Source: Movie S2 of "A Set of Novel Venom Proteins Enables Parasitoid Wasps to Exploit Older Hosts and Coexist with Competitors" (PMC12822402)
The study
The authors compare two parasitoid wasps collected in the same orchard, Asobara japonica and Leptopilina drosophilae. Both lay eggs inside Drosophila melanogaster larvae. They test each species on younger hosts (second instar, about 60 h after egg laying) and older hosts (third instar, about 96 h).

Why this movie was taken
It is part of the basic description of wasp behaviour towards hosts. One adult wasp, most likely a female A. japonica, is filmed from above among several pale larvae, most likely second-instar D. melanogaster, on a yellowish-brown surface. Single panel, ordinary colour video, no fluorescent marker. Host strain, frame interval, playback speed and scale are not given; no clock or scale bar is visible in the frames supplied.

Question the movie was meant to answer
How does the wasp behave towards larvae of this stage, and how do the larvae respond?

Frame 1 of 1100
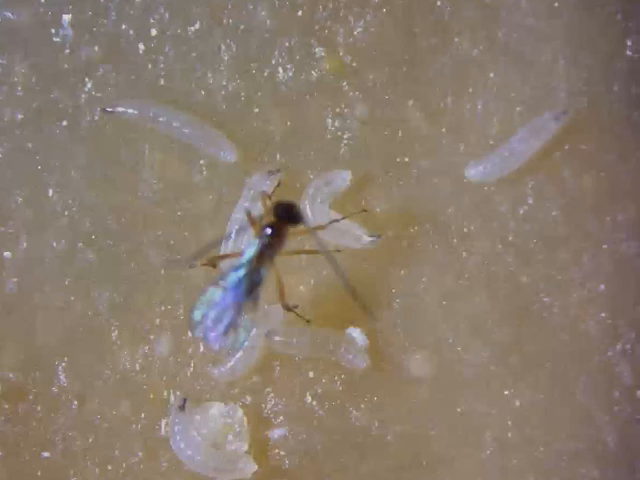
The system is a parasitoid and its host: an adult female wasp, *Asobara japonica*, among pale second-instar Drosophila larvae. In related wasps, the female finds larvae by odour, touch and movement, then probes with her ovipositor, a combined egg-laying tube and sting that also senses whether a host is suitable. Venom is injected around egg-laying. In several *Asobara* species it paralyses the host temporarily, whereas unneutralised *A. japonica* venom can paralyse permanently or kill (PMC7828074), and oviduct fluid delivered with it counteracts the toxicity (PMC4965004). Her offspring must then survive the larva's blood-cell defence. Larvae have an earlier, behavioural defence: nociceptive neurons under the cuticle detect the jab and trigger writhing or rolling (PMC3808285). The movie asks how the wasp treats hosts of this stage, and how they react.

The wasp is already within reach of several hosts, standing with legs spread over or beside them and wings folded over her abdomen. The wings hide the ovipositor region, so this frame cannot show whether she is stinging. Two larvae farther away lie extended, a posture that fits crawling or rest, while one beside her head is sharply bent and another behind her is curled into a C. The bending could be defence against an earlier attack, ordinary turning or an effect of venom; one still frame cannot separate these.

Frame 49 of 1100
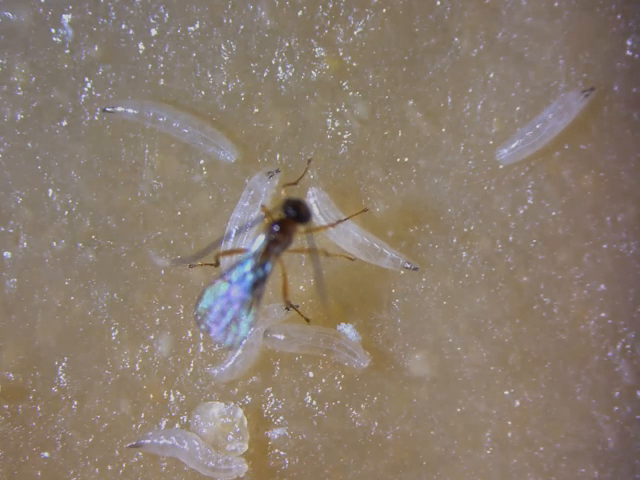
Three larvae are crawling or straightening while the wasp holds her ground. The larva beside her head unbends gradually and carries its dark mouth-hook end away from her, so its body-wall muscles work and the bend was not lasting paralysis. The larva behind her also uncurls from around a separate rounded object and extends head first. A third, well out of reach, crawls farther off, so at least some of this is probably ordinary locomotion; none of the larvae rolls.

The wasp keeps her stance, extends a foreleg and shifts a long, out-of-focus antenna, probably sampling odour or touch. Her abdomen stays over the larvae behind her, which barely leave their places. That would fit probing or egg-laying, but also rest, because the ovipositor remains hidden. The larva under her forelegs is nearly motionless, yet so is a distant one she does not touch, so stillness alone cannot be read as venom.

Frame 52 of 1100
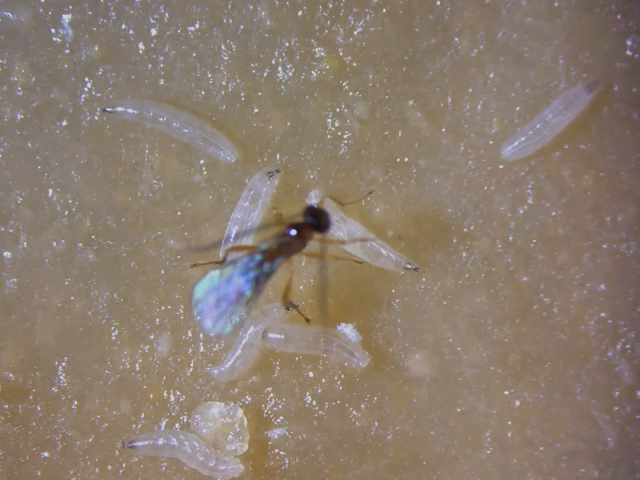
The wasp turns her attention to the larva under her forelegs while staying anchored. Her middle and hind feet hold their places as her body swings about them, bringing her head over the end of the host opposite its mouth hooks, and her forelegs are repositioned across and beyond it. Taste and touch hairs on the feet could be sampling the cuticle; both antennae seem to be held up and back, away from the host, so they are probably not tapping it.

The pivot draws her wings off the larvae behind her, and no ovipositor is visible joining her to them, which weakens my earlier suggestion that she was probing there. Asobara females can bend the abdomen forward beneath the body, so she may be lining up a sting, but her abdomen remains hidden.

The larva beneath her neither rolls nor flees. Its mouth-hook end stays put, either because light contact is below the nociceptive threshold or because it is already subdued. Two untouched larvae creep forward, consistent with ordinary crawling.

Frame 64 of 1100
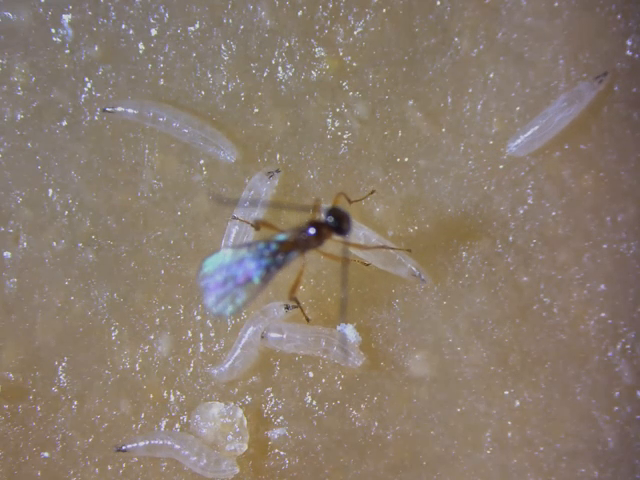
The larva under the wasp now crawls forward, and she moves with it. Its tail end is drawn in toward the body first, disappearing beneath her head, and only later does its mouth-hook end push out beyond her foot. This tail-to-head order is that of normal *Drosophila* forward crawling, in which a wave of segmental muscle contraction runs forward along the body. The larva is therefore not paralysed, which weakens my suggestion that it was already subdued. One unhurried stride without rolling looks more like ordinary locomotion than a full nociceptive escape.

The wasp shifts her head and thorax toward the larva's front end. She keeps the hind foot nearer the host planted and steps a leg of the opposite side forward onto the untargeted larva beside her, which does not visibly react. She may be following her host or bracing for a sting. Her antennae swing outward but stay raised, and no ovipositor is visible, so neither antennal inspection nor stinging is shown.

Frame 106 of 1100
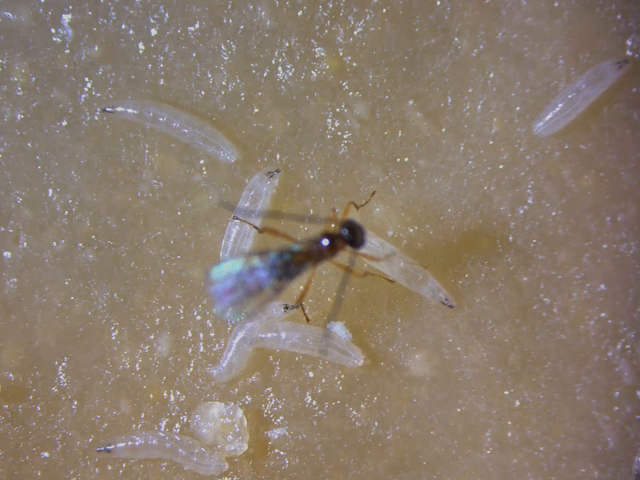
The wasp is keeping pace with the larva beneath her mainly by leaning after it. Its mouth-hook end finishes one push, holds for about twenty frames, then moves away in a short burst around frames 89-97 and holds again, while the body lengthens without curling or rolling. Such pause-and-push progress is the rhythm of forward crawling strides, so contact with her still has not provoked a nociceptive escape. She shifts head and thorax over its hind part, but both hind feet and the far foreleg stay planted. Only the near legs are repositioned, one stepping forward beside the host and another drawn back across it. She may be holding position for a sting, but her antennae stay raised and no ovipositor is visible.

One of the two touching larvae pushes its mouth-hook end out of sight under its neighbour, probably the head-first burrowing typical of feeding larvae. The neighbour, under her hind foot, stays put. Two untouched larvae also crawl forward, so her host's movement is not by itself evidence of flight.

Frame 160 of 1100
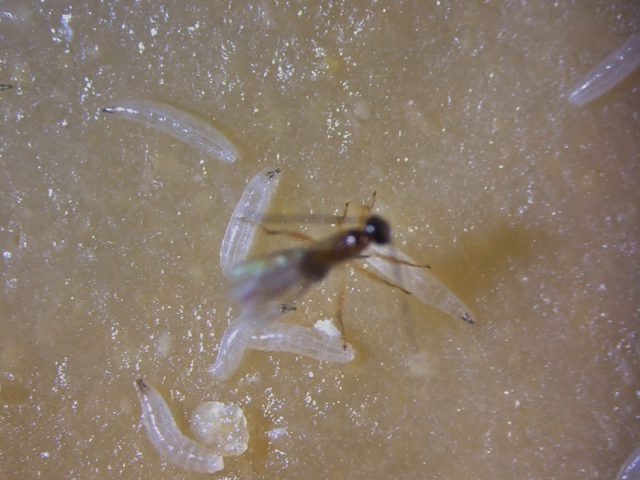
The wasp now moves from following her host toward a probing posture. Early on, she plants her near hind foot on the tail end of the neighbouring larva, and her abdomen comes into view as a short dark segment that ends well before her wingtips, as expected if it is bent down beneath her to aim the sting. By the end her body blurs while several feet stay sharp, so she has probably risen on her legs, making room for that bend. In the last moment a short dark rod appears under her thorax, pointing forward toward the host; it is probably the ovipositor with its sheath being swung forward. It is not seen entering the host, so neither venom injection nor egg-laying is established.

The host keeps creeping away, slowly and without rolling, and her near feet advance with it, partly carried on its cuticle. Her preparations have neither triggered a full nociceptive escape nor paralysed it.

Beyond her reach, one larva pulls in its head, swings it sharply aside and extends again. That is ordinary reorientation without contact, so bending alone is weak evidence of defence.

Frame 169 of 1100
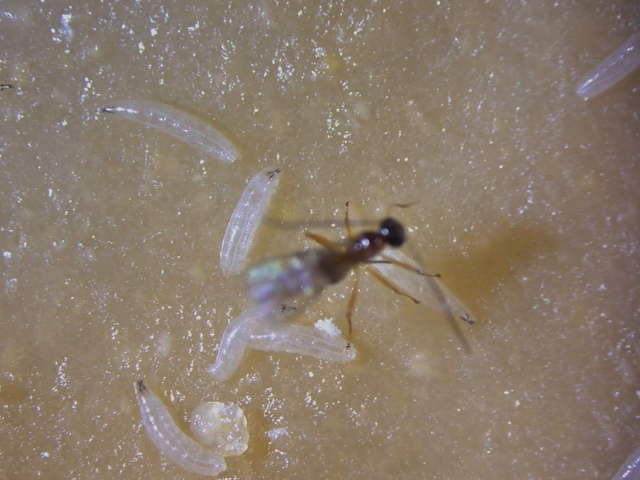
The wasp brings her body and ovipositor forward over a host that has stopped advancing. She first lifts a far-side foot off the untargeted larva behind her and keeps that leg drawn up, then moves steadily forward on her other legs. Late on, her far foreleg also lifts and swings ahead. A thin dark shaft projects forward under her thorax throughout, in line with the host's hind part and distinct from the legs, and her abdomen is a short dark mass behind her waist. Together these fit an abdomen bent beneath her to aim the ovipositor, so she is probably aligning for a sting rather than walking on. The shaft's end lies over the host and penetration cannot be seen.

The host's mouth hooks stay put as her near feet move along its body. It may be between strides, or its hidden tail may be drawing up behind an anchored head; so brief a pause does not show paralysis.

Her near antenna sweeps forward above the host's front end, perhaps sampling odour, but contact is not evident. The larva still under her near hind foot shows no defensive reaction.

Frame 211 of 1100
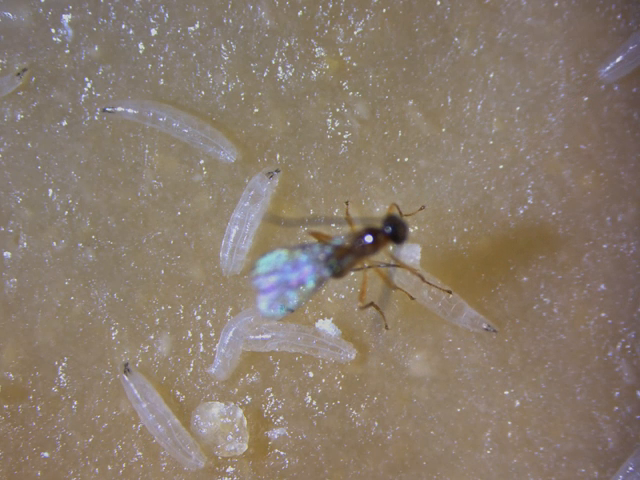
The wasp stops following and begins to probe, holding almost still with her ovipositor directed at the host. The dark shaft under her thorax stays in view and becomes longer, reaching across the host's hind part by the end. She sets down her far foreleg and moves her near hind foot off the neighbouring larva onto the substrate, giving herself a stable stance. Her near antenna swings steadily back, away from the host's front end. The wings hide most of her abdomen, and where the shaft meets the host it cannot be seen to pierce.

The host resumes crawling early, so its stop was a pause, not paralysis: its mouth hooks advance by roughly a sixth of its body length within the first twenty frames, then hold. At the end its blunt tail comes out sideways beside her head. That may be the tail being drawn up for another stride, or a first withdrawal from the shaft touching its flank. It does not roll or bolt.

Farther off, one larva straightens and crawls clear of the rounded object and another enters head first, again showing locomotion without contact.

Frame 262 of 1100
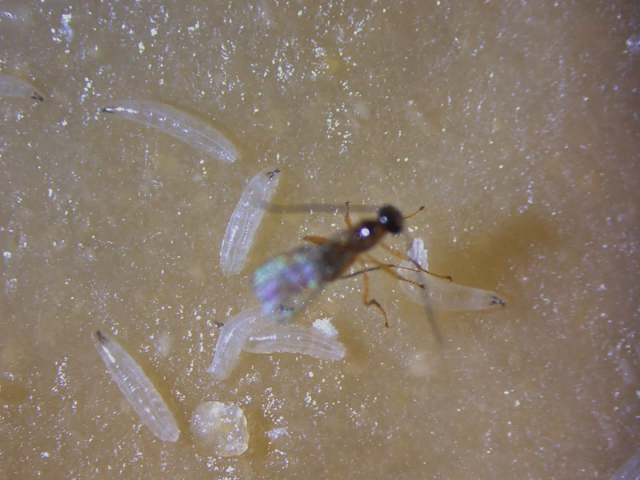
The host abruptly switches from crawling to thrashing, its strongest response yet and probably a nociceptive reaction to the ovipositor. Its tail first juts out sideways; then, over about frames 219-245, its front end draws back and curls, swings to one side and back to the other, and the body settles into a bend with its tail wrinkled. No complete roll is clear. In larvae attacked by *Leptopilina*, such back-and-forth writhing is a nociceptive behaviour, and about half of the attacks that evoked it had pierced the cuticle (PMC3808285). Opposing body-wall muscles are still powerful, so the host is not paralysed.

The thrashing barely displaces its middle, while the wasp keeps her feet planted, as if the host were held. The dark shaft runs from beneath her waist to the host's hind part throughout, and once the thrashing ends a thinner needle is seen continuing from it across the larva. These are probably the sheath and the ovipositor proper; insertion, venom and egg transfer remain unproven. Her near antenna swings outward over the host.

Behind her, dark mouth hooks emerge beyond the touching pair, probably the burrowing larva coming out. Another larva crawls clear of the rounded object without thrashing, so the outburst is local.

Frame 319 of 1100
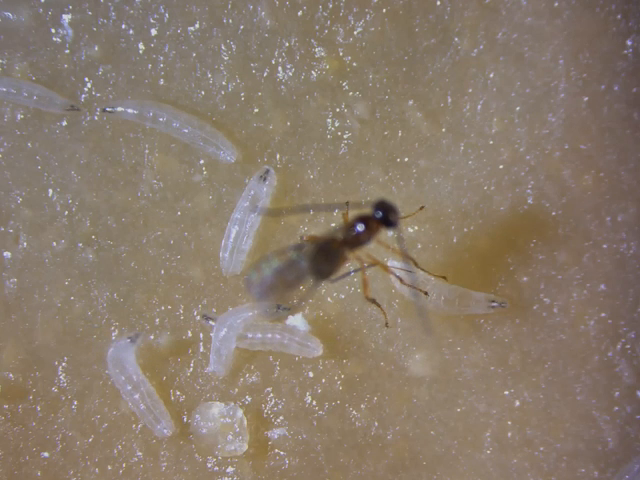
The host has gone from violent thrashing to near-stillness while the wasp holds her position, the sequence expected if a sting has delivered paralysing venom. Its mouth hooks stay almost fixed, and its wrinkled tail slowly unbends toward her. That smooth straightening fits body-wall muscles relaxing, but the nociceptive response could simply have ended, and this larva has paused and recovered before.

The wasp keeps most of her feet planted. Her wings shift enough to reveal her abdomen as a short, dark, rounded mass, probably bent down beneath her. The dark shaft still runs forward from it, and a finer needle continues beyond the shaft across the host's hind part, staying in place as the tail turns beneath it. That is what a lodged ovipositor, with the sheath held behind, would look like. The tip is not resolved, so venom and egg transfer remain inferred.

Untouched larvae remain active: one crawls into view, another retracts and turns its head. The burrowing larva draws its tail forward as its hooks advance, so the quieting is specific to the held host.

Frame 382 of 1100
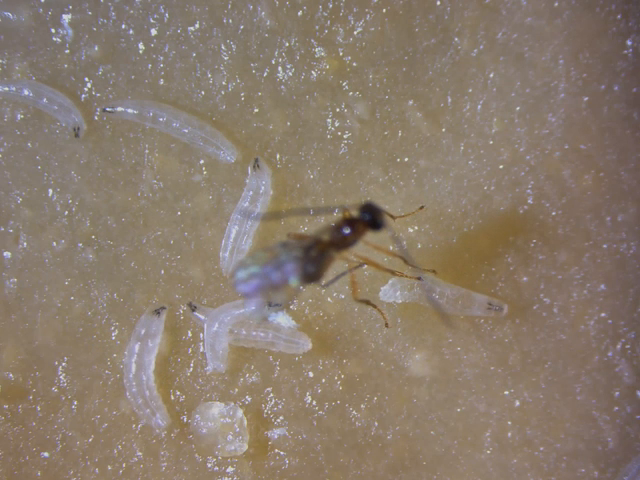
The wasp is probably still holding her ovipositor in the host, which stays quiet. The larva's wrinkled tail continues to turn and comes clear of the needle's line, while the needle still runs past it to the host's flank. The wasp then lifts a foot from the larva and lays that leg along the needle, hiding it; the dark shaft behind it keeps its length and its end hardly moves. The disappearance therefore comes from the covering leg and does not show withdrawal. Late in the interval she draws her body back, her wings shifting and blurring, without the shaft shortening. Whether the needle's tip is inside the host is not resolved.

The host neither crawls nor rolls, and its mouth hooks barely shift. It may still be held, so the stillness cannot separate venom-induced paralysis from anchoring, and another untouched larva is equally still.

Other larvae stay active: one beside her extends its head, two farther away turn, and the burrowing larva crawls on from under its neighbour, so the surface is not suppressing movement.

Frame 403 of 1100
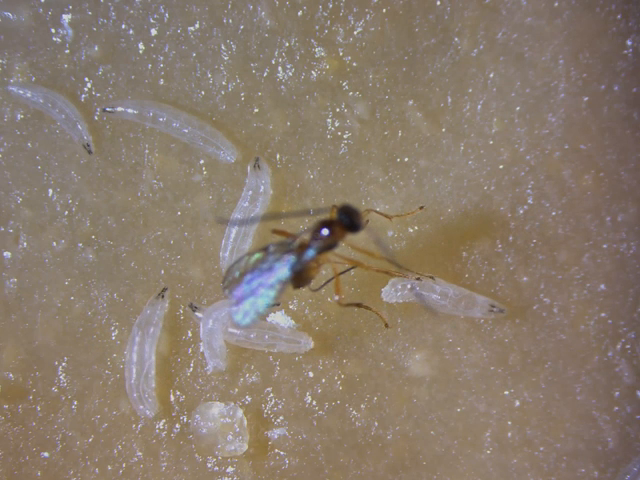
The wasp is settling back while her ovipositor probably stays in the host. She draws her head and thorax away smoothly while most of her feet hold their places, and her wings and thorax sharpen, so she has probably also lowered her body. A foot resting on the host is briefly repositioned but stays in contact, perhaps still sampling its cuticle.

Her abdomen appears as a rounded mass tucked beneath the wings, still in the forward bend used for probing. The dark shaft curves forward from it and keeps its length; beyond its end a second fine line runs beside the leg that reaches the host, probably the needle partly hidden. She shows no sign of folding the shaft away, so the simplest reading is a change of stance during one insertion, although the tip is unresolved.

The host remains in place, with only slight changes in its wrinkled tail and front end. One larva nearby completes a forward advance and another crawls farther into view. The host's continued inactivity fits venom paralysis, anchoring or both, several unstung larvae are also still, and egg-laying remains unseen.

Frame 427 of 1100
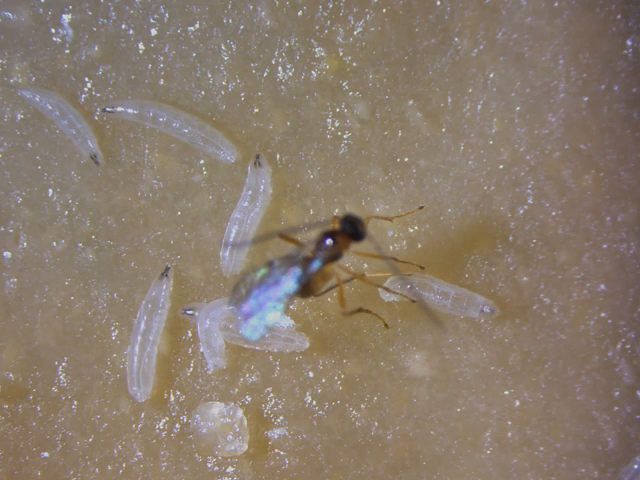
The wasp is probably continuing the same probe, and a step of her leg now exposes the ovipositor. She stays almost still for most of the interval; then, as she shifts her body, the leg that lay along the needle lifts off and is set down lower on the host. A fine, straight, paler needle is at once revealed in line with the dark shaft, reaching the larva's hind part, in the place where a line could be seen beside the leg. In related wasps the piercing ovipositor slides from darker sheaths, so the shaft is more likely the sheath and the needle the ovipositor itself. Its sudden appearance is uncovering, not necessarily a new strike. Its tip is unresolved, so penetration and egg-laying remain unproven.

The host does not thrash; it only draws in its mouth-hook end slightly while its tail smooths. If the needle has been lodged all along, no new wound would be expected to provoke it, and venom could also be weakening movement without abolishing it. Two untouched larvae crawl forward meanwhile, so locomotion elsewhere is unaffected.

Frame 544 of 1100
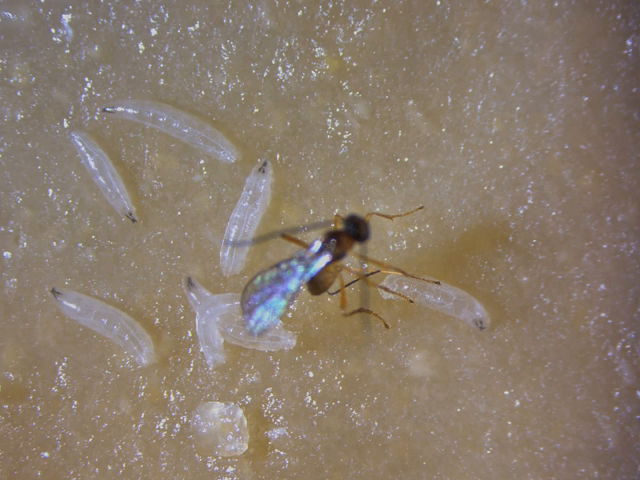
The wasp is holding a sustained probing posture while her host stays put. She lowers slightly, repositions one foot early on, then hardly moves. Her tucked abdomen and the dark forward shaft persist, and the pale needle continues from the shaft to the host's hind part; a leg covers some of it in the middle of the interval, and it is distinct again by the end. A needle held this steadily fits a prolonged insertion, when venom or an egg could be delivered, though its tip is not resolved.

The host makes no crawling stride or thrash. Its front end draws in and turns late on, so any venom effect is incomplete; restraint could also explain its failure to advance.

Behind her, the burrowing larva extends its mouth hooks close to a neighbour's flank. The neighbour pulls in its head, bends sharply away and crawls off, while the burrower retracts, turns and creeps forward. This resembles the known gentle-touch response, probably through mechanosensory neurons under the cuticle, though contact is unresolved and spontaneous turning is possible. Another larva crawls steadily without contact, so the host's immobility remains local.

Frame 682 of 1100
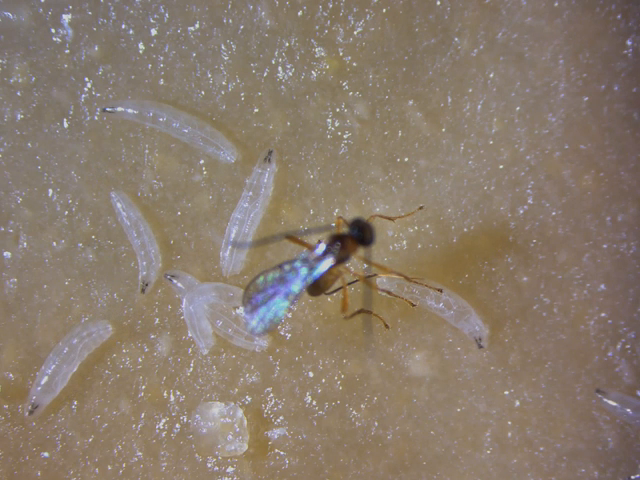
The wasp keeps probing one host while the larvae around her crawl freely. She barely shifts, her feet stay planted, and the dark shaft and pale needle still run from her tucked abdomen to the host's hind part. So long a stance is more than a brief test jab would need, and fits venom or egg delivery, but the tip remains unresolved.

The host's tail stays near the shaft while its front end pulls in and pushes out several times, ending extended and swung aside; from about frame 645 the mouth hooks come almost to rest. Its front muscles still work early on, arguging against complete paralysis then; the later quiet could be venom taking hold or a simple pause. Partial venom action, mechanical anchoring or both could prevent a stride. It does not thrash, though a distant untouched larva also stays still.

Behind her, a crawling larva meets the burrower almost head to head. It then shortens and turns its front aside, and the burrower later turns too, strengthening the gentle-touch interpretation. Farther off, another larva bends sharply without visible contact, then straightens in a new direction, as in normal exploratory turning.

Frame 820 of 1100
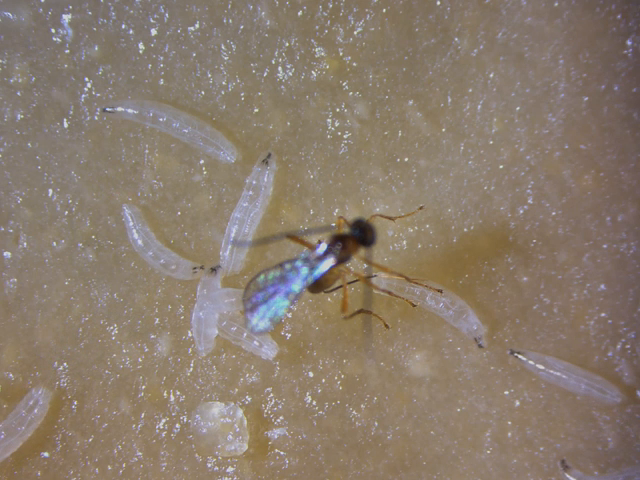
The wasp keeps up her probing posture on the same host, and this stability is the main result. Her feet, tucked abdomen, forward shaft and pale needle barely move, as expected if the ovipositor is lodged for prolonged venom or egg delivery, though the tip remains unresolved. The host's front end has stopped its earlier in-and-out movements: its mouth hooks shift by no more than about one per cent of body length, and there is no stride or thrash. That deepening quiet fits paralysis developing during the probe, but anchoring or rest could contribute, and an untouched larva farther off is equally still.

Behind her, a crawling larva reaches the burrower's head and bends its front toward it. The burrower swings its head aside and extends, then draws back slightly, yet the two end with their mouth hooks almost touching. Such repeated close approach weakens my gentle-touch avoidance interpretation; they may be exploring or feeding at the same spot.

Elsewhere, one larva crawls steadily out of view and another crawls head first toward the host, showing no obvious alarm or avoidance of the wasp.

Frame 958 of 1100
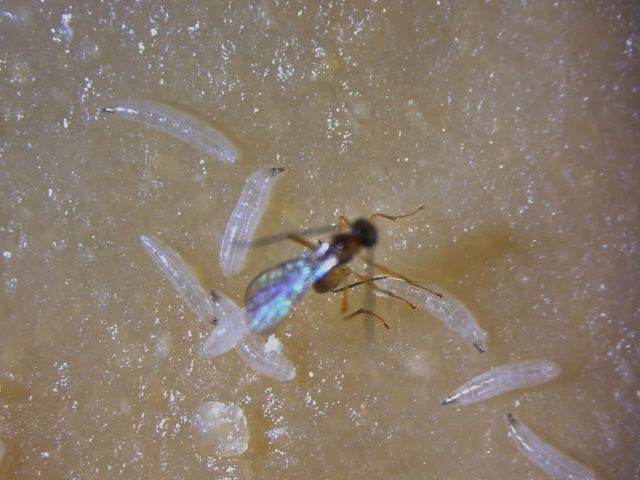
The host stays put when another larva meets it almost head to head, while the wasp keeps her feet planted and her shaft and needle on its hind part. The approaching larva stops, pulls back, bends sharply aside and crawls off on a new heading. That resembles the gentle-touch response and partly restores the interpretation I weakened last time, though actual contact is unresolved. The host's mouth hooks do not visibly shift during the encounter, which fits dulled responsiveness from venom. Only after the other larva has turned aside does its head push out briefly and draw back, around frames 880-895, coming to rest about a twentieth of a body length from where it was. Its front end is therefore quiet but still able to move, and no stride follows.

The wasp's rounded abdomen becomes more exposed as her wings shift slightly. The persistent needle still suggests prolonged insertion; venom or egg transfer remains unseen.

Behind her, the other larva pushes its head alongside the burrower, whose hooks draw back while a hind end in the pile slides outward, probably a backward retreat. The pale clump appearing there is away from the shaft, so it gives no evidence of egg-laying.

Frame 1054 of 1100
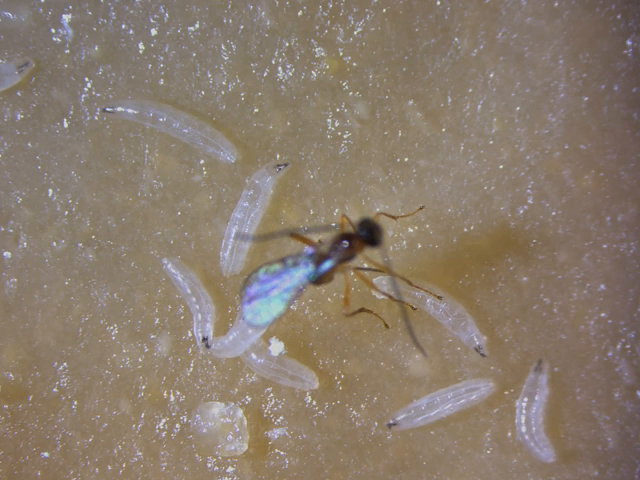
The wasp is probably withdrawing her ovipositor. For more than half the interval she holds the same posture, with the pale needle running from the dark shaft to the host's hind part as before. Around frames 1015-1035, as her body starts to move forward, the needle dims, shortens and is lost, while the dark shaft is still in view; this fits the ovipositor being drawn out and back against its sheath, although a leg lying close by could hide some of it. She then shifts her head and body forward over planted feet, her wings cover much of the tucked abdomen, and her near antenna swings forward and down over the host. The dark shaft tilts with her body, its end close to the host's tail. Egg transfer remains unseen.

The host barely reacts: its tail and mouth hooks hardly move and it makes no stride or thrash as the needle goes, which continues to fit partial paralysis.

Elsewhere, the larva that met the host crawls steadily away. Another brings its head near that larva's tail, then bends aside and crawls on, again resembling gentle-touch turning. Behind the wasp, the burrower pulls in its head and turns it beneath her wings, while another larva advances against its hind part. Proximity to the wasp alone does not stop movement.

